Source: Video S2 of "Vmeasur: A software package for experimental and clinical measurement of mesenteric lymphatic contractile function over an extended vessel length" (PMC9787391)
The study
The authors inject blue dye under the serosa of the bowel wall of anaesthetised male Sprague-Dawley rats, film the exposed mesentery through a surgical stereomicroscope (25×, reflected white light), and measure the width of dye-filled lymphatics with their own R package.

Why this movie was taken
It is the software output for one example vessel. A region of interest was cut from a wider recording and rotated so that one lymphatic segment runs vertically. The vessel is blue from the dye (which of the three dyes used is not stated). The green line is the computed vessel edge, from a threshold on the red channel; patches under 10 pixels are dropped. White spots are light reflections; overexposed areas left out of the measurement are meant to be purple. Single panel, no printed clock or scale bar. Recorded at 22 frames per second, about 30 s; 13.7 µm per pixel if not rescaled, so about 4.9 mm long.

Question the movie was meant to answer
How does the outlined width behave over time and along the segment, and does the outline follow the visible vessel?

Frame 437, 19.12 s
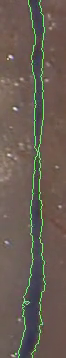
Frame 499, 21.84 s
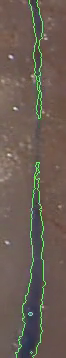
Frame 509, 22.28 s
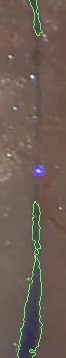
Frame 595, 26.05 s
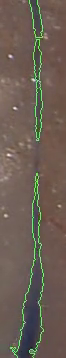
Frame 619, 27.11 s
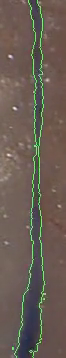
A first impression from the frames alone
A beat-locked surface glint may show wall relaxation before dye returns, separating slow inflow from prolonged contraction. Seen: a bright reflection sits on the emptied vessel at 0.00, 4.47-5.96, 10.26-11.14, 16.14-17.11, 22.28-23.99 and 29.74-30.00 s. It is absent whenever the segment is filled. It is dim or gone at 17.98 s and 24.82 s, although the outline there is still missing, and dimmer at 11.97 s. A glint depends on surface curvature and tilt rather than dye, so it is a readout independent of the threshold. Inference: the vessel or overlying serosa has begun to change shape before detectable dye returns. If so, the wall was already relaxing near 24.8 s in the delayed cycle, while the neck reconnected only near 27 s. That would favour weak inflow over a persistently contracted muscle, which width alone could not decide. Whole-tissue motion could also move the glint.

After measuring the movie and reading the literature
Surface glint switches off as lymphatic refilling begins
A bright reflection over one rat gut lymphatic appears each time the vessel empties and fades around the first few percent of dye return, earlier than a dye threshold shows it, but it cannot tell slow inflow from slow muscle relaxation.

Whether the glint truly precedes lymph return could not be fully settled, and whether the delayed beat reflects weak inflow or slow muscle relaxation cannot be tested in these films, which hold no pressure, wall or muscle signal.

What is seen is clear. When this rat mesenteric lymphatic empties, a bright spot appears on its axis just beyond the neck, in 5 of 5 emptying episodes, and it goes out as the vessel refills. I measured it in Video S1, the uncropped footage of the same recording without drawn outlines, so this is one vessel in one animal.

Against a dye threshold of the sort the software uses, the spot goes out early in 4 of 4 testable refills: 0.5-0.6 s in ordinary beats, 1.5 s in the delayed one. Most of that extra second comes from the threshold. Summed dye around the site is up by 2-6% of its swing at half fade, clearly so in beats 3 and 4, and has risen in 4 of 4 within half a second. In the delayed beat dye rises slowly and the spot also fades slowly, 0.70 s against 0.26-0.35 s.

Three results go against a purely dye-linked spot. At the site itself the rise at half fade is only about 2% and weak in each beat, and fitted onsets there come 0.20-0.46 s later in 4 of 4. The spot turns on with more dye present than when it goes off. And 13 of 14 nearby beat-locked glints correlate best slightly ahead of dye. A short true lead therefore stays possible, about 25%. It is not longer in the delayed beat when measured from half fade (0.26 s), though it is when measured from the start of the fade (0.79 s).

Whole-tissue motion is unlikely: 16 of 58 matched glints within about 0.8 mm of the vessel follow the beat, and 0 of 124 farther away do. The locked ones lie mainly beside the upper vessel. That the nearby surface bends with each beat is a reasonable inference; that the spot sits on serosa is untested.

So the reader's sighting stands, and the vessel was probably no longer shut by about 24.5 s. The step to weak inflow does not follow. In isolated lymphatics raised upstream resistance slows expansion, which makes it plausible only.

The source paper excludes reflections and does not report this, though it plots the slow fourth refill. Reading vessel pulsation from surface reflections is known for the neck. What remains new is a small instance of that in a lymphatic.

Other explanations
1) The surface or wall changes shape shortly before local dye returns. About 25% for a true lead of a few tenths of a second. For: site onset after half fade in 4 of 4 beats; from the fade start the lag is longest in the delayed beat, 0.79 s against 0.38-0.72; hysteresis in 4 of 4. Against: nearby dye rising at the same time; onsets carry error of about 0.1-0.3 s and a hinge fit tends to date a gradual start late.
1b) The further step, that the delayed beat was weak inflow and not prolonged contraction: cannot be decided. Slow muscle relaxation and weak inflow both give slow expansion after the same start. No pressure, wall or muscle signal exists in these films.
2) Whole-tissue motion. About 5%. Against: 0 of 124 matched far glints locked; background shift mostly under 1 px during fades 2-5, though some sideways jitter to about 1 px near 22-24 s. For: several-pixel drift in the first second and after 28 s, so the first fade and last onset are insecure.
3) Neighbouring segments tilt the surface. About 25% as a contributor within the main explanation. For: locked glints off axis in both signs; neighbours refill first in the delayed beat.
4) Dye absorbing the reflection. Under 5%: the loss is complete while dye is still within a few percent of its nadir.

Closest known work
Nearest: PMC8979108 (opened, passages), Specular Reflection Vascular Imaging in 10 volunteers: specular reflection used to show skin displacement from carotid and jugular pulsation. Same: reflection as readout of a vessel moving a surface. Different: neck skin, blood vessels. PMC9032810 (opened, passages): the model and prototype behind it. Left as new: only the instance, small serosal glints beside one contracting lymphatic, and their on/off hysteresis.
PMC5608746 (opened, passages): in isolated lymphatics, expansion begins as muscle activation decays, and added upstream resistance slows it (recovery about 2.1-fold longer). Bears on weak inflow; no glints.
PMC9787391 (source, opened): glints excluded only.
Other searches found no lymphatic surface-reflection readout; not exhaustive.

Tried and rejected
S2 glint trace alone: contaminated by outline, replaced by S1. S2 outline width: too noisy. Lowest-frame nadir as baseline: replaced by a fixed pre-fade baseline, which weakened the site result. Near-vessel glints as a group test in the delayed beat: of 14 glints, 10 gave a transition, scattered from 24.2 to 26.9 s, and 4 gave none, so no common early event. Lag scan: 13 of 14 of those glints correlate best when placed 0.09-0.44 s ahead of dye and 1 slightly behind. This favours rival 1, but glints that switch at different dye levels, and hysteresis, can also produce such lags. Unmatched 0 of 427 control: many far glints hardly vary, so the matched 0 of 124 is the fairer count.

